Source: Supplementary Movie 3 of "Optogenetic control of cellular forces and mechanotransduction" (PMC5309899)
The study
The authors build light-controlled tools that change where a RhoA activator sits in cultured MDCK epithelial cells, and test what this does to cell forces, the cytoskeleton, tissue shape and signalling. The tool, optoGEF-RhoA, is the catalytic DHPH domain of ARHGEF11 fused to CRY2-mCherry; blue light makes CRY2 bind CIBN, and the binding reverses in the dark.

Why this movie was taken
It tests the version with CIBN at the plasma membrane. Two clusters of MDCK cells stably express CIBN-GFP-CAAX and optoGEF-RhoA on a soft collagen-I-coated polyacrylamide gel (12 kPa). The bottom cluster (blue square) gets one 488 nm pulse every 10 s for 190 s; the upper cluster is the unlit control. Greyscale is the optoGEF-RhoA (mCherry) signal in both panels. Left: red arrows are traction forces on the gel. Right: yellow arrows are differential tractions, relative to the -50 s frame. Printed clock runs from -50 to 640 s. White bar 20 µm; red bar 250 Pa; yellow bar 175 Pa.

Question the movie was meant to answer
Do traction forces change in the lit or unlit cluster during and after the light pulses, and if so how, when and where?

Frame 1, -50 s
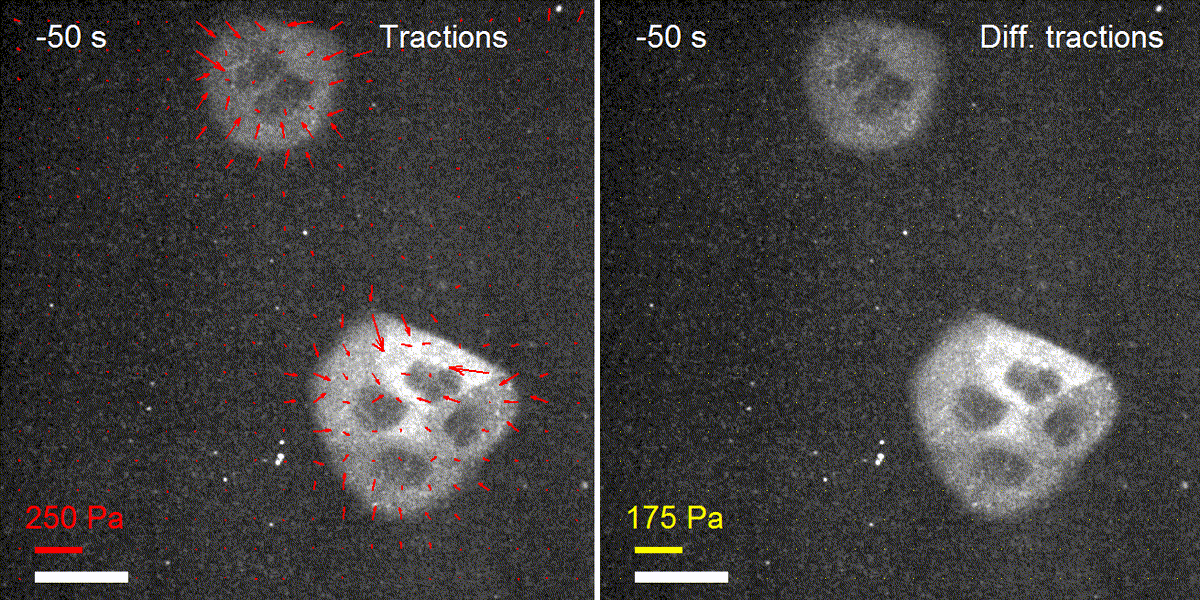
Two small islands of MDCK epithelial cells are pulling on a soft gel at their resting tension, before any blue light. In such cells, RhoA-GTP activates ROCK and formins, which drive myosin II contractility and actin assembly; integrin adhesions pass the tension to the collagen, while cadherin junctions balance it between neighbours. The optoGEF carries the catalytic domain that loads RhoA with GTP. Blue light should bring it to CIBN on the plasma membrane, where RhoA resides, so the experiment asks whether this relocation alone raises force, how quickly, and whether the force falls once the pulses stop.

For now the optoGEF is mostly cytosolic: its mCherry signal fills the cytoplasm, leaves the nuclei dark, and shows no continuous membrane rim. Its level differs between cells, highest in the cell along the lower island's straight edge, and the upper island is dimmer overall, so the control also carries less tool. Both islands already contract, with tractions pointing inward from their margins. The lower island pulls hardest near the two ends of its straight edge, where a taut actomyosin bundle may be anchored, though actin is not labelled. The differential map is empty by definition, because this frame is its reference.

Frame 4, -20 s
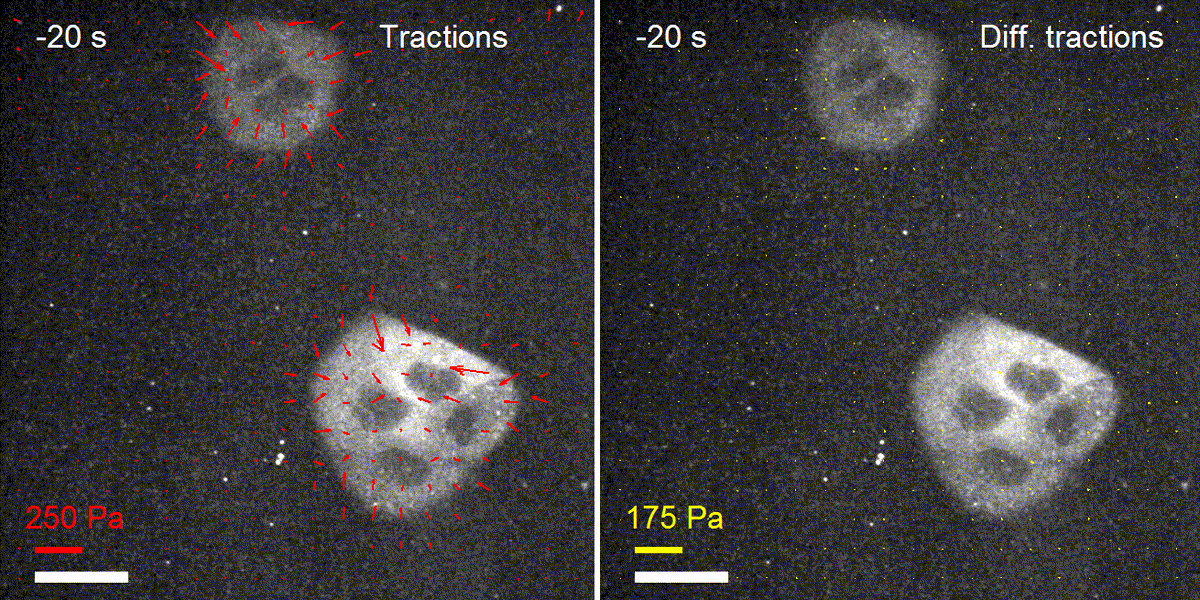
Both islands hold their resting tension for these 30 s, still unlit. The same inward pulls persist at the same sites, including the two strong ones near the ends of the lower island's straight edge, and the island outlines hold. The differential map shows only scattered specks, about as small on bare gel as under the cells, which sets the noise floor that any response to light must exceed.

Steady force does not mean idle machinery: RhoA probably cycles between GTP- and GDP-bound states while myosin and actin turn over, with activation and inactivation in balance. The optoGEF remains cytosolic, with no membrane rim. Imaging mCherry therefore causes no visible recruitment, as expected because CRY2 responds to blue light and mCherry is excited at longer wavelengths. Whatever basal activity the cytosolic GEF has, it is not driving tension upward over this interval.

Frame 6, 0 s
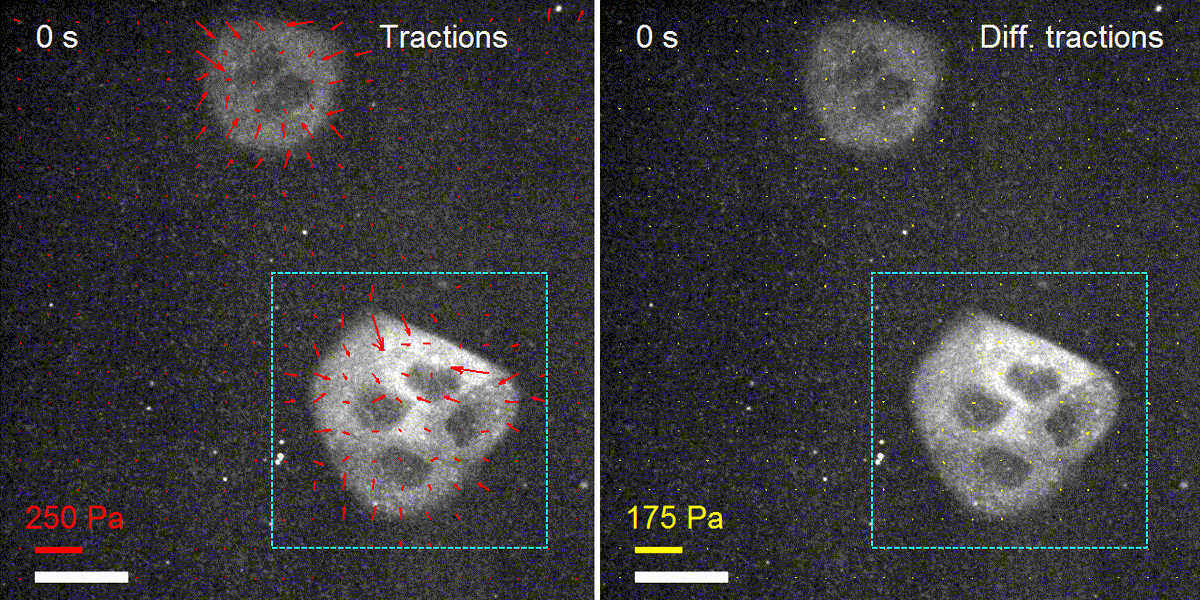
The lower island is only now entering its light period, and its cells have not yet responded. The blue square marks the first pulse, but the optoGEF still fills the cytoplasm, with no membrane rim or loss of cytosolic signal. Both islands keep their resting pulls, and the differential map remains at the noise floor, with slightly longer specks under the lower island too small to count as a response.

That fits the order of steps. In other work, CRY2 binds CIBN within seconds of blue light, so this image was probably taken before or right at the pulse, too early to catch recruitment. Force should lag further, because RhoA must load GTP, ROCK must raise myosin light-chain phosphorylation, and filaments must build tension before the adhesions pull harder. The flat 50 s baseline in both islands means that a later rise confined to the lower one would be hard to blame on drift.

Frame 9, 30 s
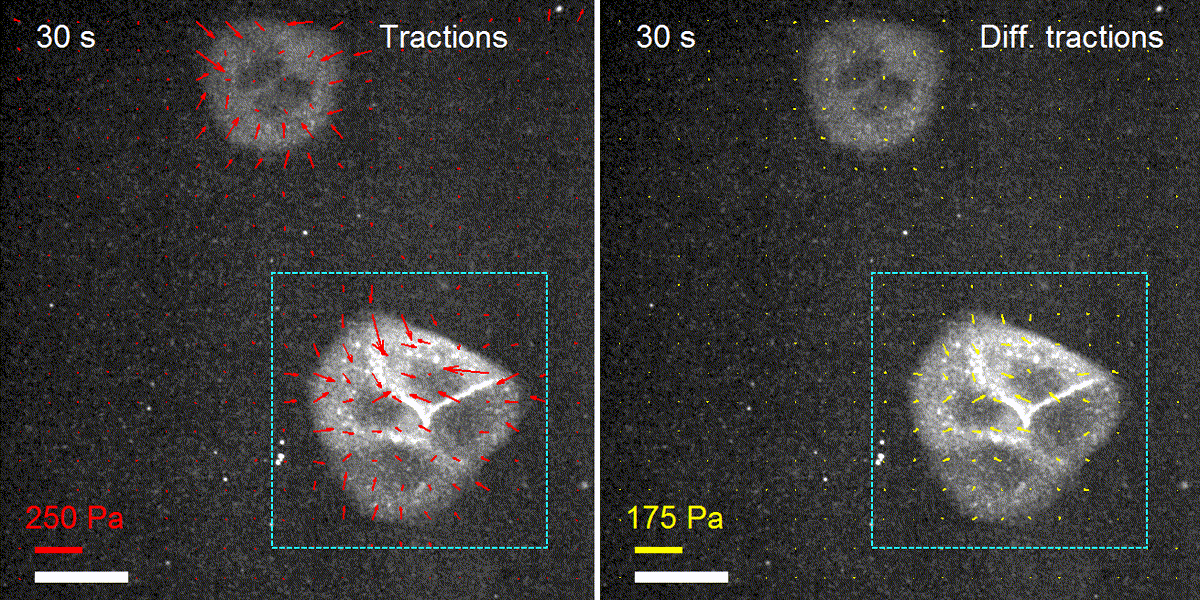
The lit cells have moved their optoGEF to the plasma membrane, and their pull on the gel is starting to rise. Recruitment comes first: by 10 s the cytosol has dimmed, leaving the nuclei less distinct, and the contacts between cells are lined with optoGEF-RhoA. They probably look brightest because two membranes meet there edge-on, so this need not mean preferential recruitment to junctions. The scattered puncta may be CRY2 clusters or membrane folds.

Force follows within seconds. Differential tractions are barely above noise at 10 s, clear by 20 s and larger at 30 s, mostly pointing inward from the margins and strongest in the upper half, around the cell that carried most tool. Relocated GEF is probably loading RhoA, with ROCK then activating myosin already in place, since the island hardly changes shape. The unlit island shows neither recruitment nor a comparable traction rise, which argues against drift.

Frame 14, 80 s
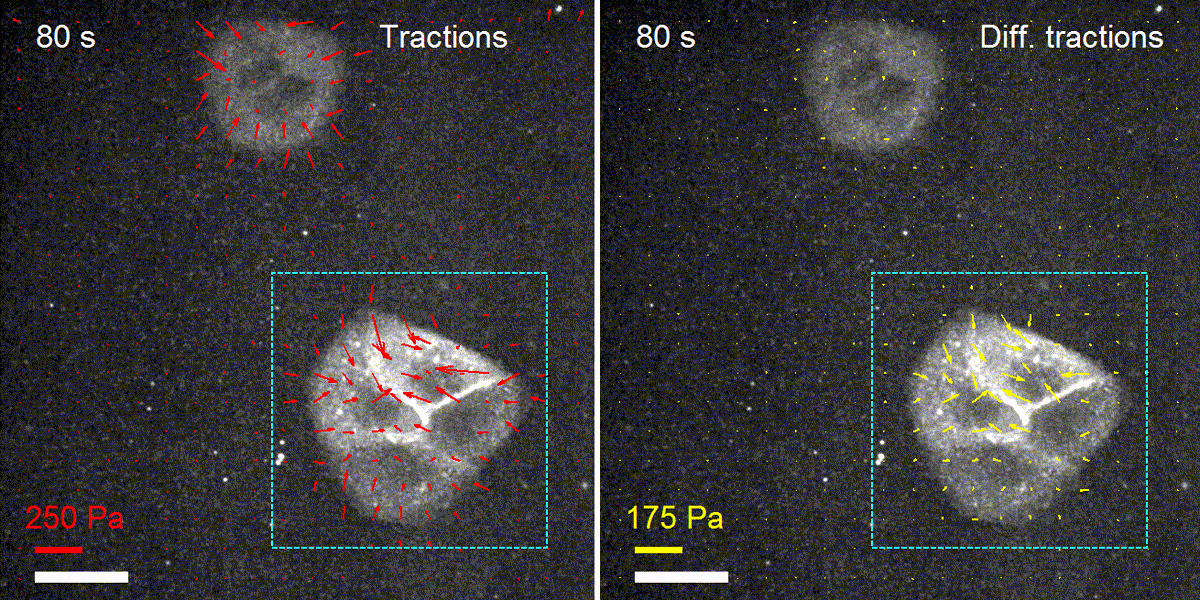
The lit island keeps building tension although its optoGEF has largely finished moving: the signal at contacts and puncta looks much as it did at 30 s, while the differential tractions lengthen through 80 s. The force is therefore not simply tracking recruitment. Membrane-held GEF is catalytic and probably goes on loading RhoA, so ROCK keeps raising myosin light-chain phosphorylation, perhaps with formins adding actin. Repeated pulses should keep CRY2 bound to CIBN.

The extra pull amplifies the resting pattern, growing at both ends of the straight edge, consistent with existing bundles and adhesions bearing more load. It also grows beneath the cells near their bright contacts, so internal adhesions contribute and tension is not carried only to the outer margin. The lower cell, with less tool, adds little, which fits a dose effect but could also reflect weaker adhesions. The outline barely changes, so contraction is nearly isometric. The unlit island stays at noise.

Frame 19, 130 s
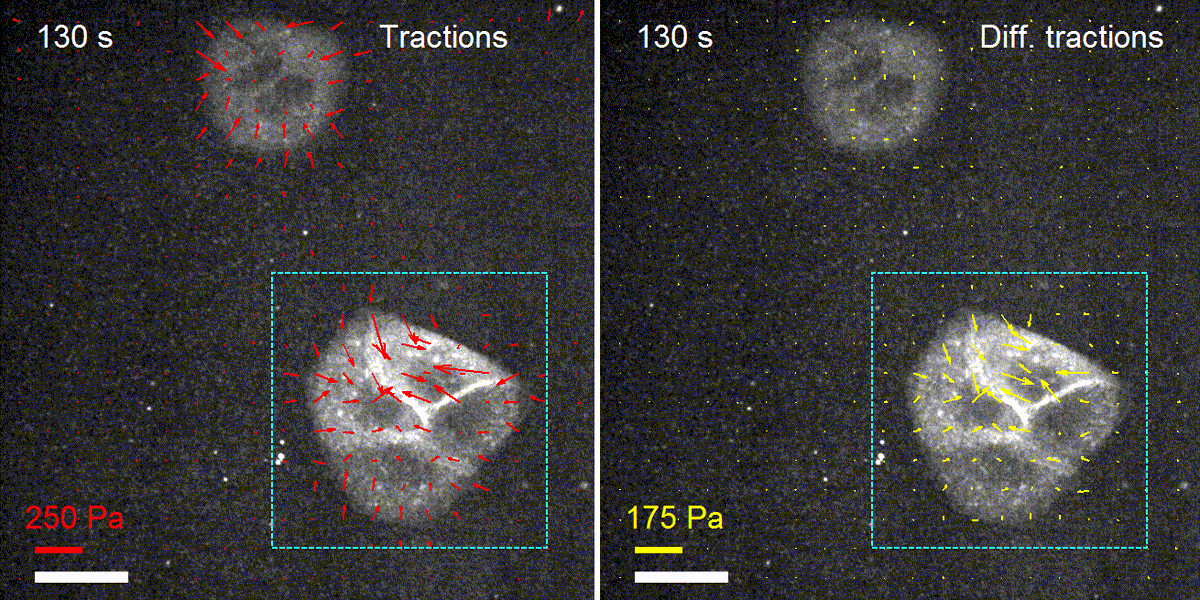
The lit island is approaching a new, higher tension: the pulses continue, but its force now climbs much more slowly than in the first 80 s and is nearly level by 110 to 130 s. Most differential tractions along the rounded margin stay near their 80 s lengths. The clearest further growth is beneath the cell that carried most tool, where pulls under its nucleus and beside its straight contact lengthen by roughly a fifth to a third. The inward pull at the pointed end of its straight edge gains about as much as the smaller of these, then levels off by about 120 s. That cell is therefore the last to finish loading its adhesions.

The optoGEF has not left the membrane, because contacts and puncta keep their signal and the cytosol stays dim, so loss of the activator does not explain the slowdown. More probably, GAPs returning RhoA to its GDP form and phosphatase acting on myosin light chain are coming into balance with the extra GEF activity, or available myosin and actin are becoming limiting; tractions alone cannot separate these. The island still holds its outline, and the unlit island stays near noise.

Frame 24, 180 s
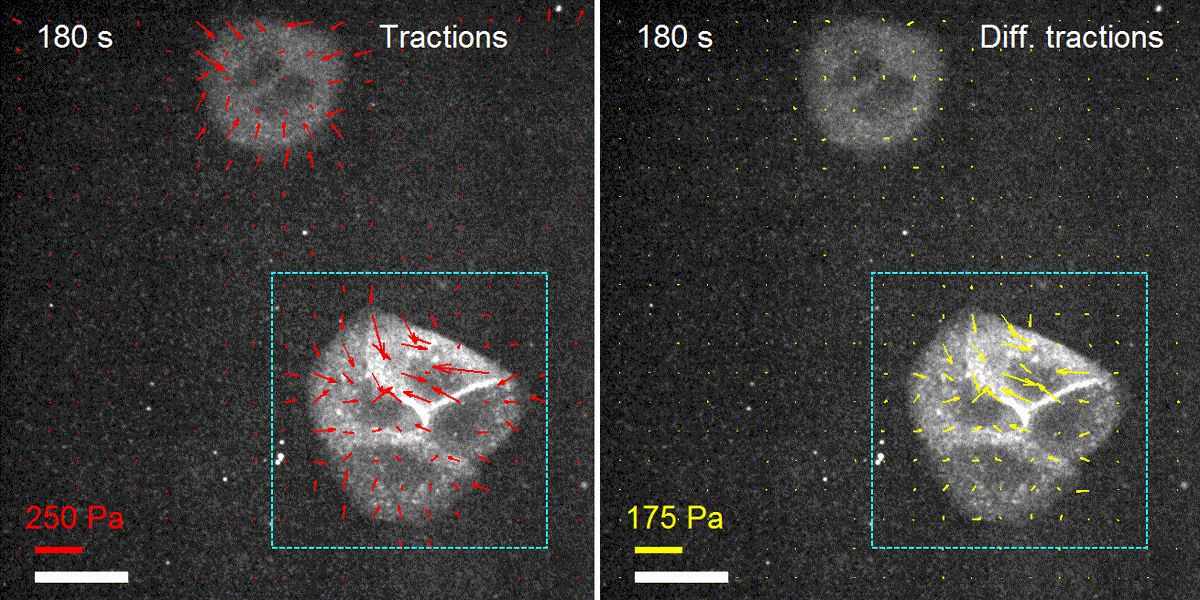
The lit island has reached its raised tension and is holding it as the light period nears its end. The differential tractions along its margins keep their 130 s lengths and directions, and the inward pull at the pointed end of the straight edge has not lengthened since about 120 s. The only visible adjustment is beneath the cell with most tool, where the pull beside its straight contact turns slightly while changing little in size. Even the cell with most tool, the last to keep loading, has therefore levelled off.

The optoGEF still lines the contacts, so the plateau forms with the activator in place. This supports a balance between continued RhoA loading and its GAPs, with myosin phosphorylation matched by phosphatase, although limiting myosin or actin remains possible. Adhesions and junctions bear the load without visible slipping or rupture, as the outline holds. The unlit island stays at its resting pull. The next test is whether tension falls when the pulses stop, as CRY2 reverts in the dark and GAPs and phosphatase act unopposed by the recruited GEF.

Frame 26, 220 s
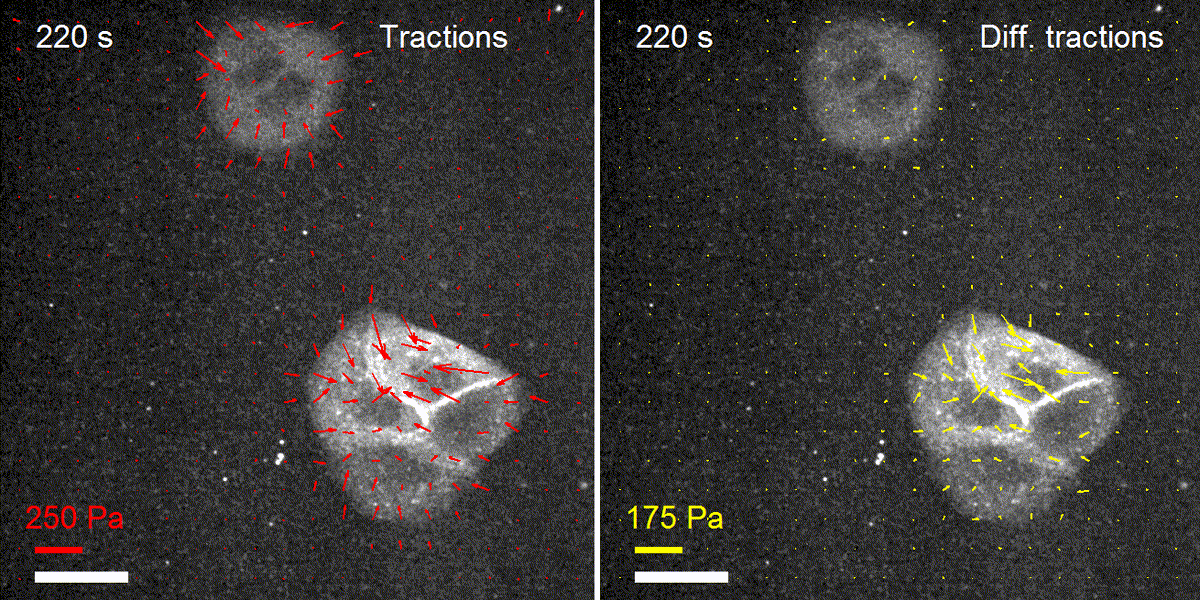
The lit island is holding its raised tension although blue light has stopped: about 30 s after the pulses end, its extra pull has not clearly relaxed. The differential tractions keep nearly the same lengths and directions, including the inward pull at the pointed end of the straight edge and those beneath the contacts of the cell with most tool. Small differences elsewhere are no larger than the noise.

The activator explains much of this delay. OptoGEF-RhoA still lines the contacts, with no obvious return to the cytosol, so the membrane-held GEF is probably still loading RhoA in the dark. In other work, CRY2 releases CIBN over minutes, far more slowly than it binds. Persistent myosin phosphorylation could also sustain force, but that cannot be tested until the optoGEF leaves. The island keeps its outline, so its adhesions still bear the load, and the unlit island stays at its resting pull.

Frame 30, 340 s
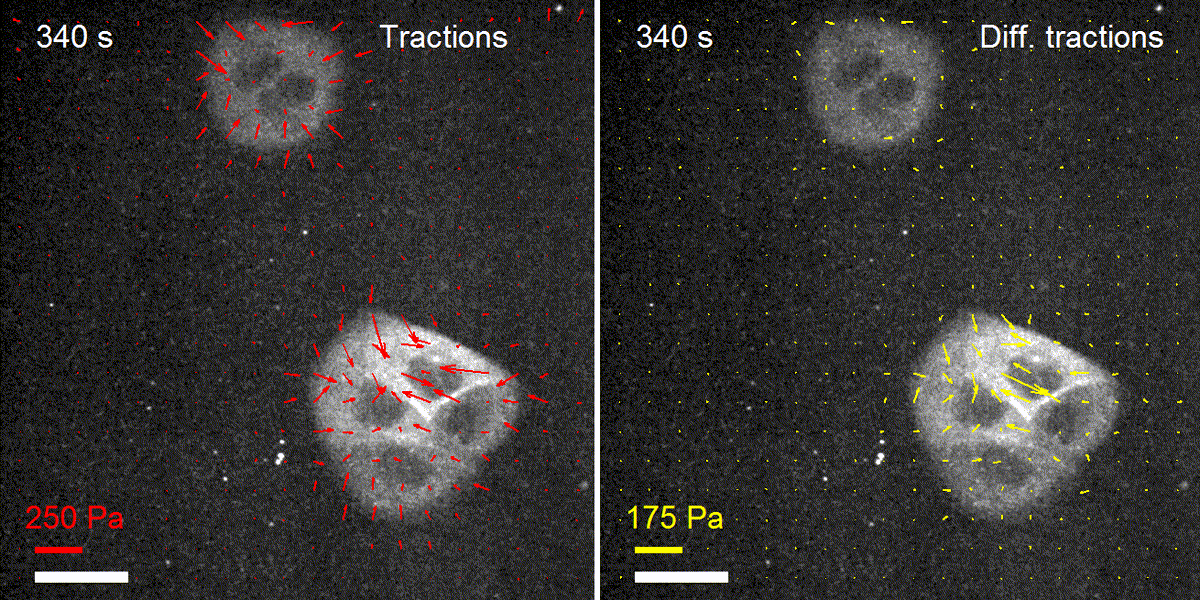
The lit island is releasing its activator in the dark, and its extra tension is starting to fall unevenly. OptoGEF-RhoA is returning to the cytosol: the contacts dim progressively, the cytoplasm brightens and the nuclei stand out again. Most puncta fade too, favouring reversible CRY2 assemblies or membrane-bound tool over fixed folds. Some signal still lines the contacts of the cell with most tool, so release is incomplete.

Force lags behind this release. The added inward pull at the pointed end holds until about 280 s, then shortens by 340 s, and several smaller pulls weaken. GAPs are probably now outpacing RhoA loading, while myosin phosphatase lets bundles lose tension with a delay. Yet beneath the same cell's contacts, the opposed pulls persist and one lengthens as a neighbouring pull fades, suggesting that load shifts between internal adhesions, or that residual GEF sustains it there. The unlit island stays near noise.

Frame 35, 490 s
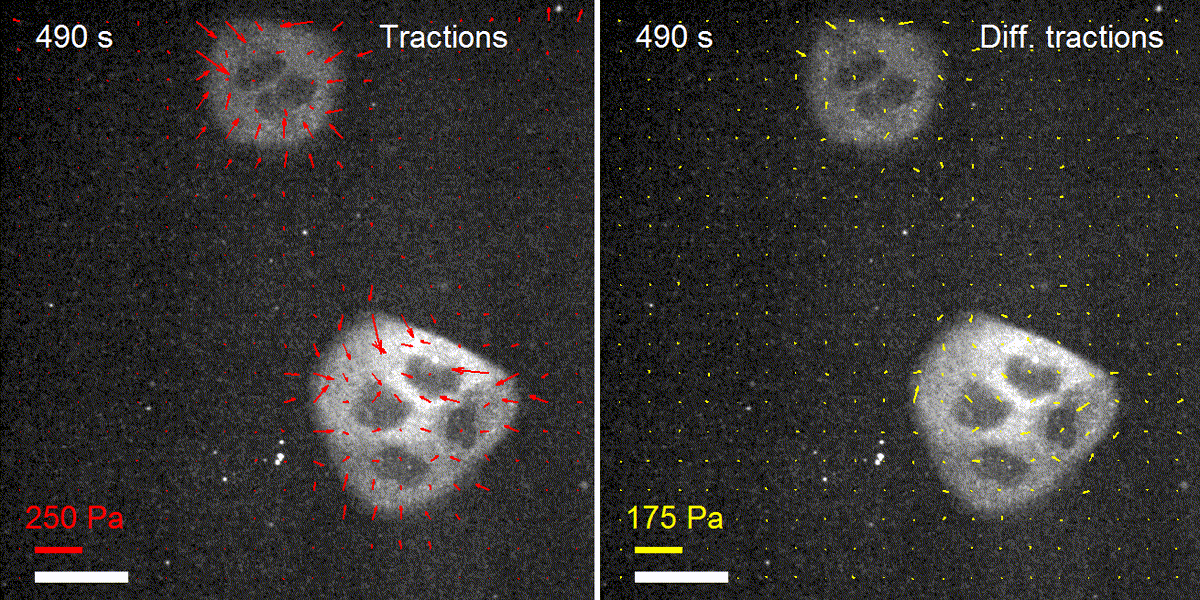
The lit island has returned to roughly its resting tension. About two-thirds of the force drop in this interval comes between 340 and 400 s, with a slower tail that ends by about 460 s. The last visible optoGEF-RhoA leaves the membrane over the same period: contacts around the cell with most tool still show at 370 s, fade by 400 s and are almost gone by 430 s, as the cytoplasm fills and the nuclei stand out sharply.

The opposed pulls beneath that cell collapse together as its contacts lose signal. Pulls along the rounded margin, beneath cells with less tool, decline over the same minutes. This supports residual GEF having sustained the extra tension across the island, rather than a lasting shift of load beneath one cell. With the activator gone, GAPs can probably clear the extra RhoA-GTP, and myosin phosphatase undo the added light-chain phosphorylation.

The original pulls near both ends of the straight edge remain, and the outline holds, so the bundles and adhesions evidently survived the extra load. Recovery is not quite complete: the inward part of the extra pull is about a quarter of its peak, still somewhat more than the small differences now appearing in the unlit island, whose resting pull persists.

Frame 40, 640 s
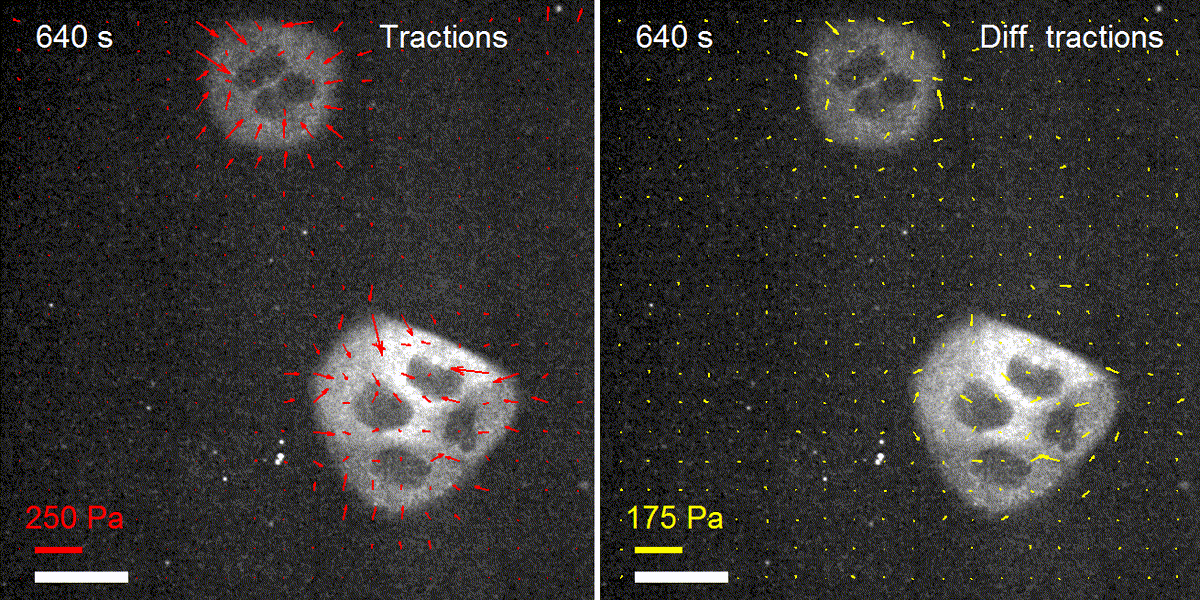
The lit island has settled at its resting tension and stays there, with optoGEF-RhoA fully cytosolic: nuclei remain sharply excluded and no contact regains signal. The original pulls near both ends of the straight edge persist, and the raised tension does not return.

The remaining differential tractions lengthen slightly and patchily, mostly beneath the lower cell and along the margins, without the inward pattern seen under light. The unlit island develops similar small differences at its own margin by 640 s. They therefore probably reflect ordinary adhesion and myosin remodelling, or slow drift from the -50 s reference, rather than residual RhoA activation.

Across the movie, force rose within about 20 s of recruitment, plateaued, then fell over minutes as the GEF left the membrane. This supports membrane location as a reversible switch for contractility, with GAPs and myosin phosphatase probably resetting the system. The unlit island's lower tool level still makes it an imperfect control.

